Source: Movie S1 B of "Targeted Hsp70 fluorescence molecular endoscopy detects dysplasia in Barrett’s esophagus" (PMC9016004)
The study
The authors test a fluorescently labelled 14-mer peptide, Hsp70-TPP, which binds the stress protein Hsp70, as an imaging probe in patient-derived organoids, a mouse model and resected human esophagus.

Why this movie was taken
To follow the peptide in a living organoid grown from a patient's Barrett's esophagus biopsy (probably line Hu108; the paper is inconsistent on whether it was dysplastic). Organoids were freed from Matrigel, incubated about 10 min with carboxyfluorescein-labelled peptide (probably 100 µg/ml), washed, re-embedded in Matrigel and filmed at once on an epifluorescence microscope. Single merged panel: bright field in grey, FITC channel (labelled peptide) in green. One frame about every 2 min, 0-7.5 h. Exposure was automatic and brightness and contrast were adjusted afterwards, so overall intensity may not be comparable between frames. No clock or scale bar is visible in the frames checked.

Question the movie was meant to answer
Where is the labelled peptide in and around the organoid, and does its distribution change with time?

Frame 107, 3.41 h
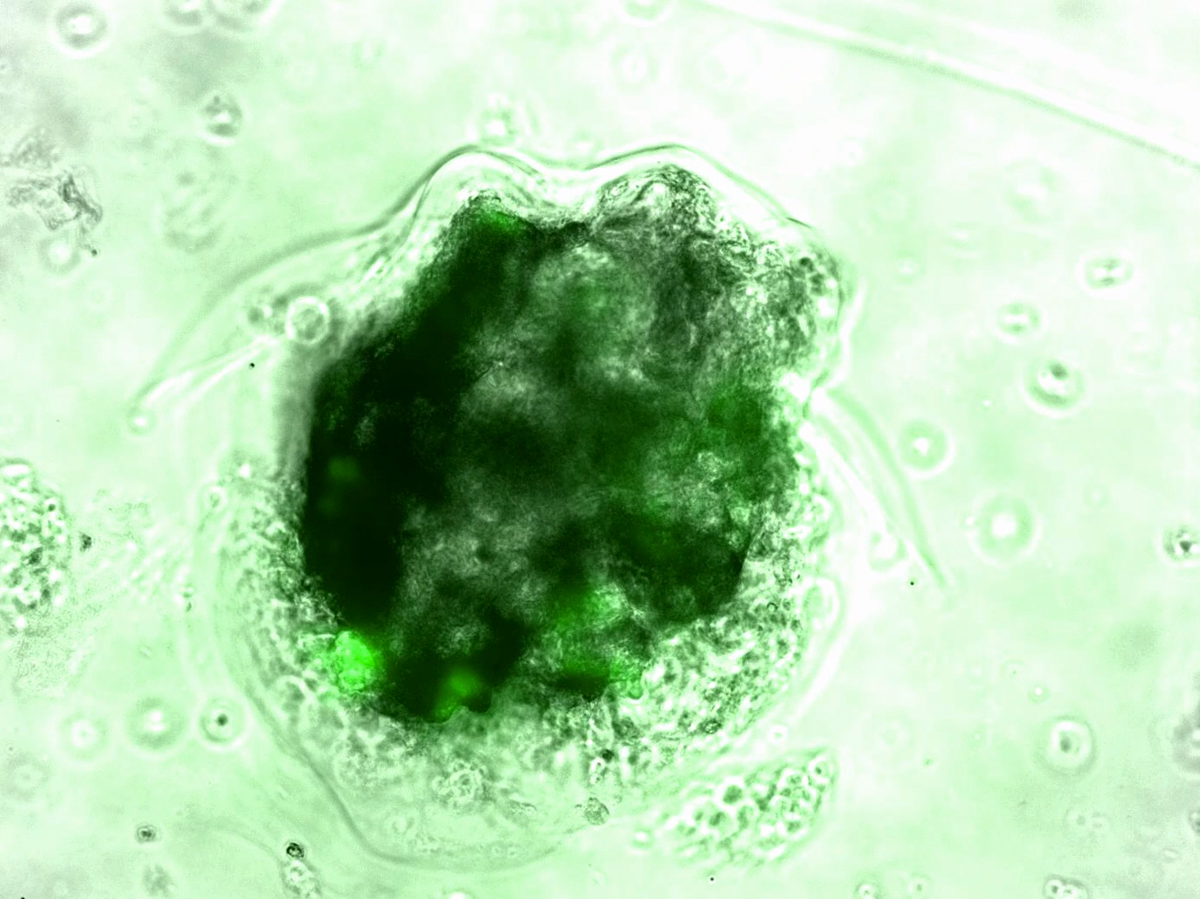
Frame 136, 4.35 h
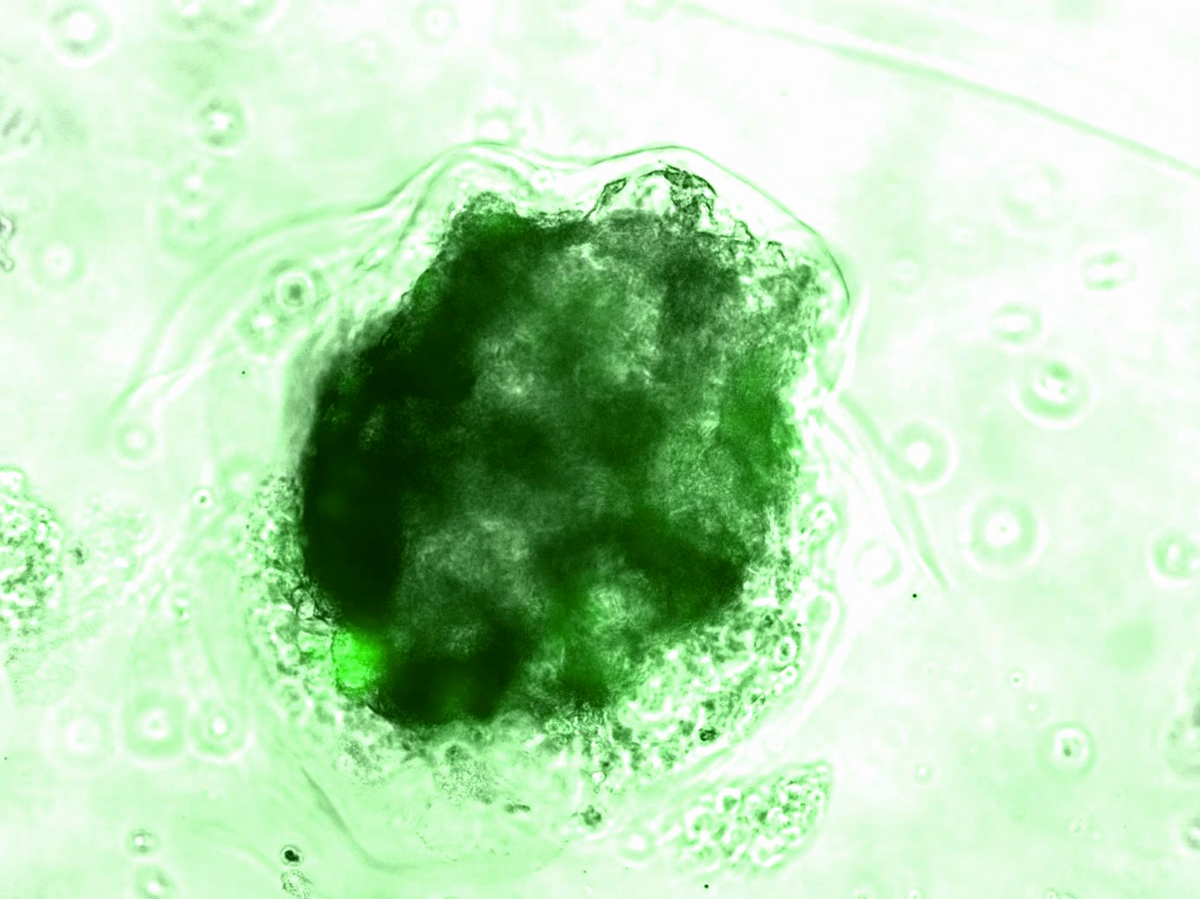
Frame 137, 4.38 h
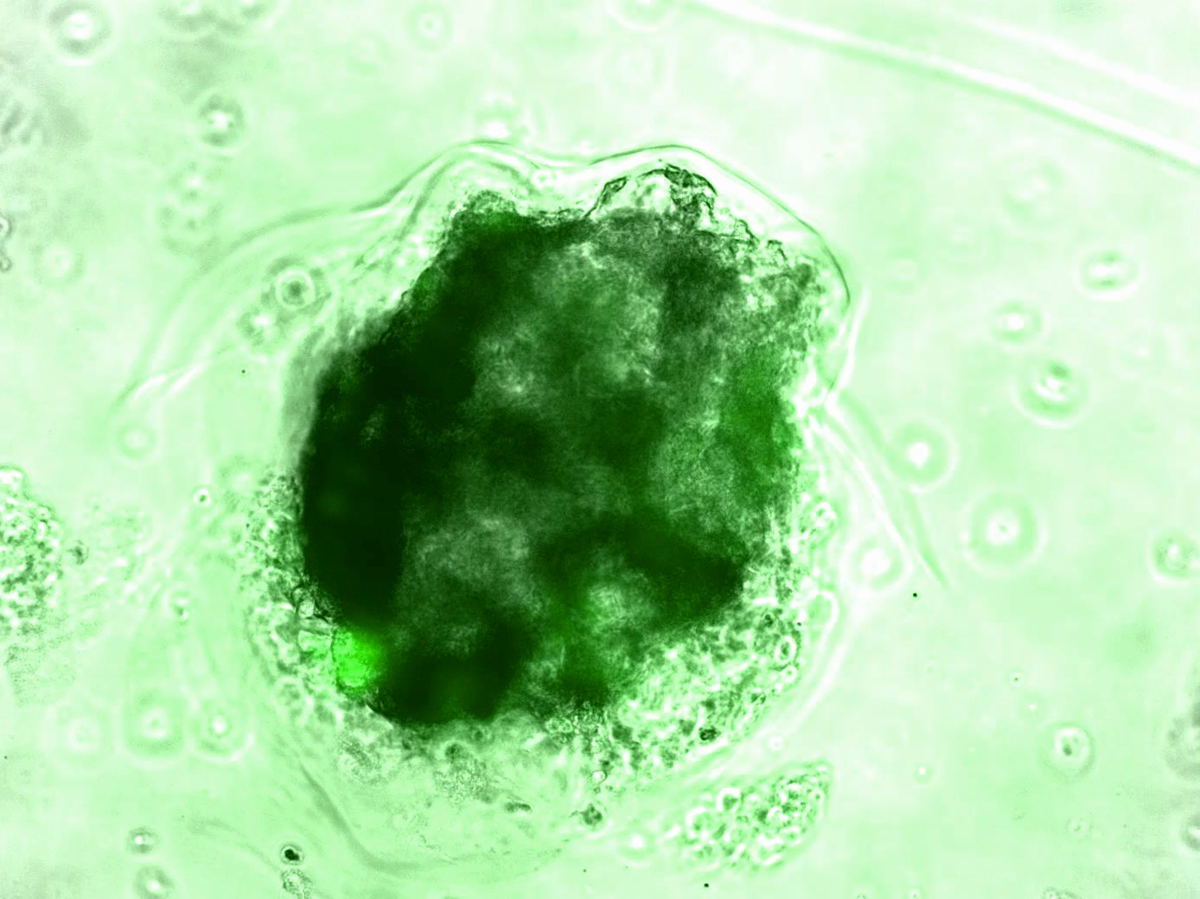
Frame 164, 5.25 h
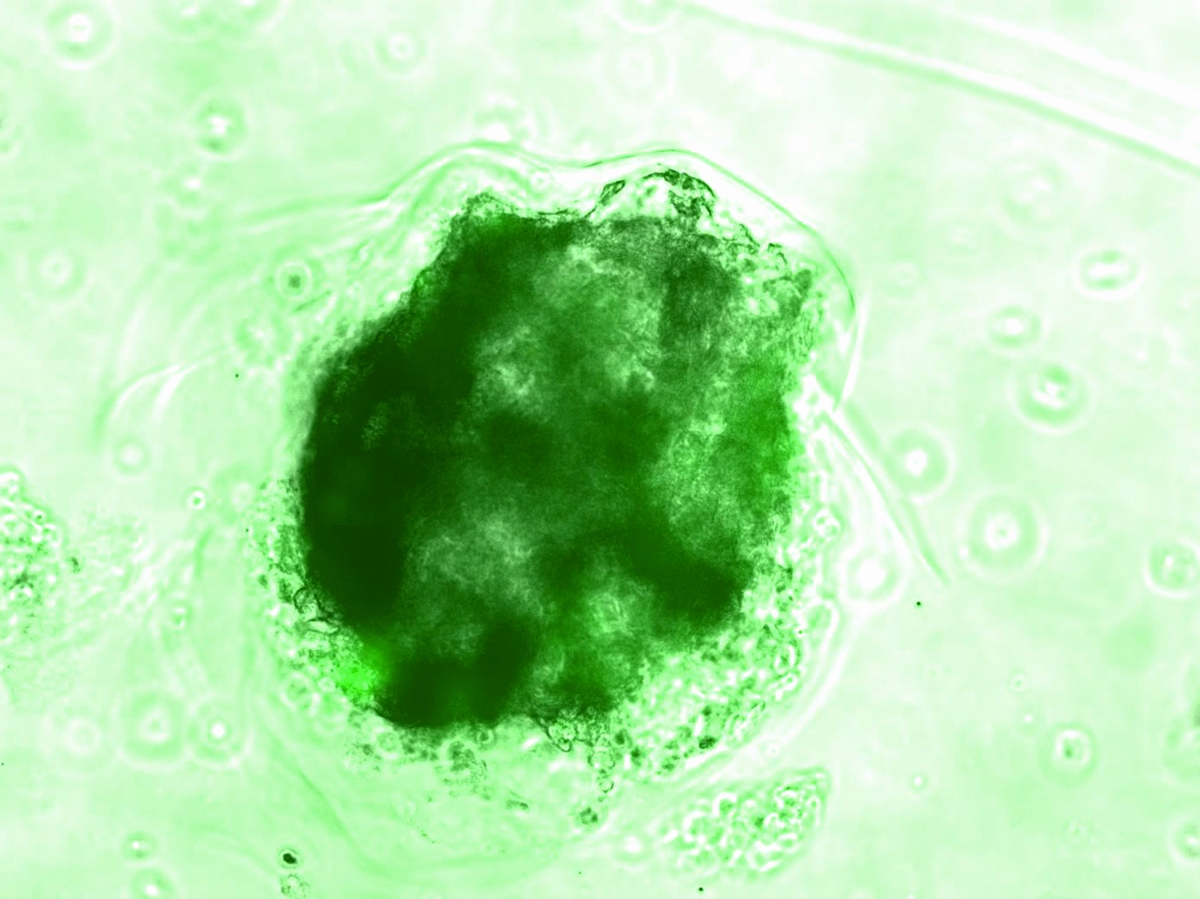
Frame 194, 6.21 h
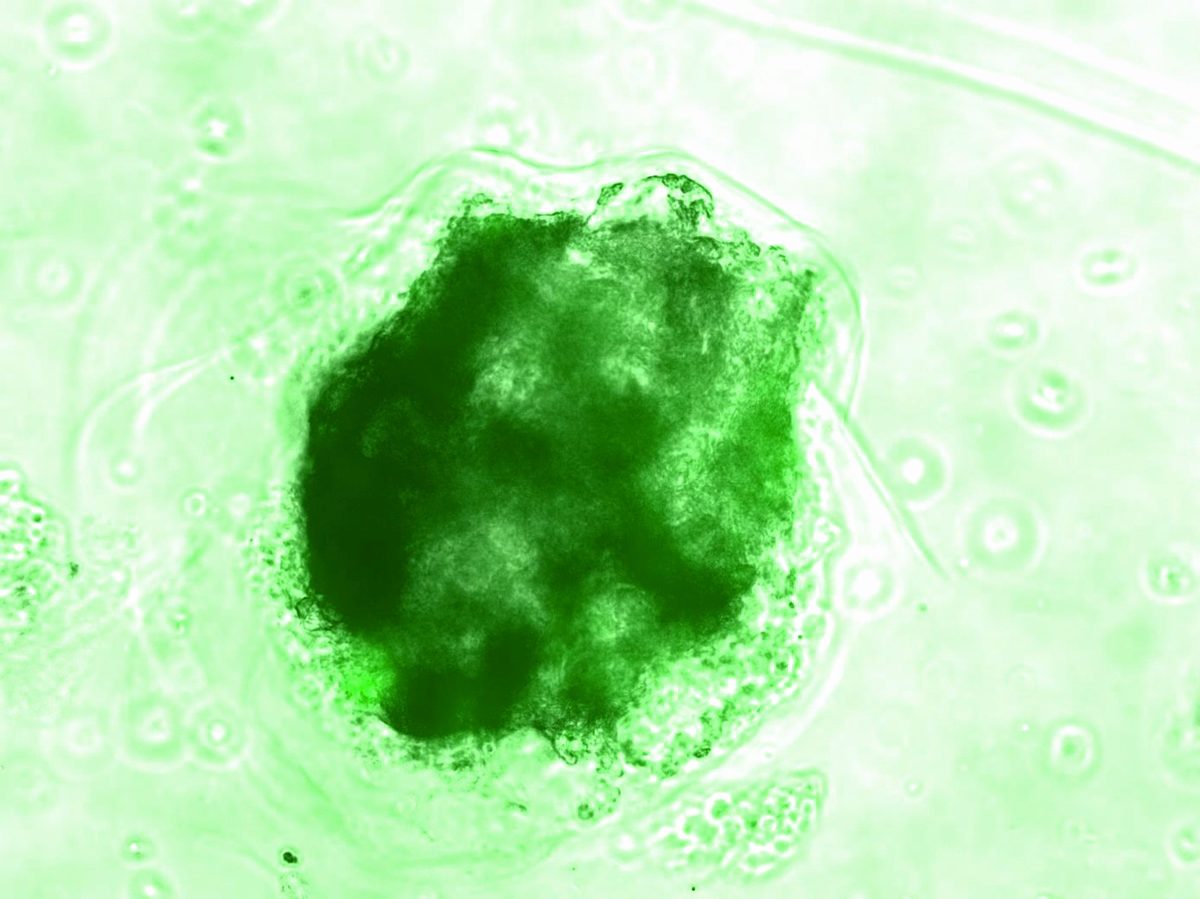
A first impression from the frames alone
One part of the strongest depot loses its peptide in about 13 minutes and changes texture, while the part below it brightens. The label falls in one rounded body and rises just below it at 4.65-4.85 h. The body's bright-field texture turns speckled and its edge line breaks up afterwards, while neighbouring outlines stay sharp. Loss, local gain and a structural change in one place suggest a labelled cell or mucus pocket collapsing and handing on its contents. If so, long retention reports intact containers as much as binding affinity. Rotation of the body or drift of its upper surface out of focus remains possible.

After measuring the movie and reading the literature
Some labelled pockets empty in minutes
One labelled pocket of this organoid really loses about half of its peptide signal in about ten minutes, as do a few others while most fade slowly, but the apparent brightening of the part below it is only a brightening of the whole picture.

What cannot be tested comes first: there is no viability dye, mucin stain, z-stack or fixed exposure, and only one organoid. The cause of what follows is inference.

The first reader saw one part of the strongest depot fade while the part below brightened, and read it as a container collapsing and handing on its contents. The fading is real; the handing on is not supported.

Movie S1 A is the same recording with the label in its own panel. The upper body's label, background subtracted, falls from 113 to 55 between frames 145 and 152, mostly within 10 minutes. Random ordinary tissue never fell by more than 15 over a similar interval. The loss is compact, survives drift correction and is largely not regained nearby, though one correction shows up to 8% returning. No splice falls inside it.

At the same time distant gel and the organoid's dark core brighten by as much as the lower body. Corrected, the lower body is flat or falling. Released peptide is about a hundred times too little to explain the field-wide rise. The paper used automatic exposure, the likely cause. A weak crescent below the depot is not fully explained by drift.

The emptied body also becomes more transparent in bright field: unchanged before the event, then a rise larger than in 98% of matched patches. Its change of pattern is not special, because the lower body, which kept its label, changes as much.

Is this how depots generally lose label? No. Of 22 label peaks followed from frame 92, 4 drop suddenly and 18 fade gradually; among the 9 strongest it is 4 and 5. The adjoining west lobe, followed from frame 130, makes a fifth sudden loss about 10-15 minutes after the first. A claim that retention in general reports intact containers is therefore too wide.

Membrane failure of a labelled cell remains my leading reading at 50%; mucus discharge and movement in depth together are 35%. 

The source paper reports progressive internalization only. Fig. 2C ends before the event and Fig. 2D pools the depot into one border region. Fig. S1 could not be displayed in two attempts. The nearest known paper suspected leakage of this same peptide from permeabilized cells, and tracer efflux from dying cells is established. What is left is a modest new instance, useful as a caution about the late frames.

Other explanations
1. Hand-on of peptide to the body below: 5%. For: raw rise is simultaneous and a weak crescent remains. Against: distant gel and dark core rise as much; corrected lower body flat or falling.
2. Mucus pocket discharging: 18%. For: Barrett's epithelium contains goblet cells (established knowledge); explains why only some depots step. Against: nothing seen identifies mucus; cannot be excluded.
3. Rotation or depth change: 17%. For: single wide-field plane, shrinking and drifting organoid, and the unemptied lower body changes pattern too. Against: depot moved about 0.3 px, most lost flux does not reappear.
4. Dimming by acidification or bleaching inside an intact pocket: 9%. For: carboxyfluorescein is pH sensitive (established knowledge). Against: bleaching would not pick one body; does not predict the bright-field rise.
5. Splice or codec artefact: 1%; the fall spans about 6 frames without a seam.

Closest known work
Nearest: PMC4148261 (opened): same carboxyfluorescein peptide, endosome-to-lysosome uptake in breast cancer cells; suggests peptide leakage from permeabilized cells as a reason for failed co-staining. Same: label may leave when membranes open. Differs: deliberate permeabilization, no live loss.
PMC8720079 (opened): efflux of loaded fluorescent dextrans in secondary necrosis. Same process proposed; differs in induced death of a cell line.
PMC6294780 (opened): single-cell time-lapse; lysosome stain declines 6-9 min before rupture. Same minutes scale; differs in macrophages and an acidity stain.
PMC10987646, PMC10611922 (not opened, abstracts): release of contents in other death types.
PMC9016004 (source, opened): no description of loss.
Left as new: only that, in one organoid, a minority of depots of this probe empty in steps.

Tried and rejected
Hand-on to the lower body: rejected, rise is field-wide. Released peptide as source of that rise: about 100-fold too little. Seam: none. Drift as cause of the loss: loss stays -57 to -66 over shifts of 0 to 1.5 px. 'All pockets empty in steps' (implied by my first title): rejected, 18 of 22 do not. Texture change as specific to the emptied body: not supported. A check listed 60 minima, many from early movement and seams, so it is not used as a count. Part of a check crashed; redone in a check.

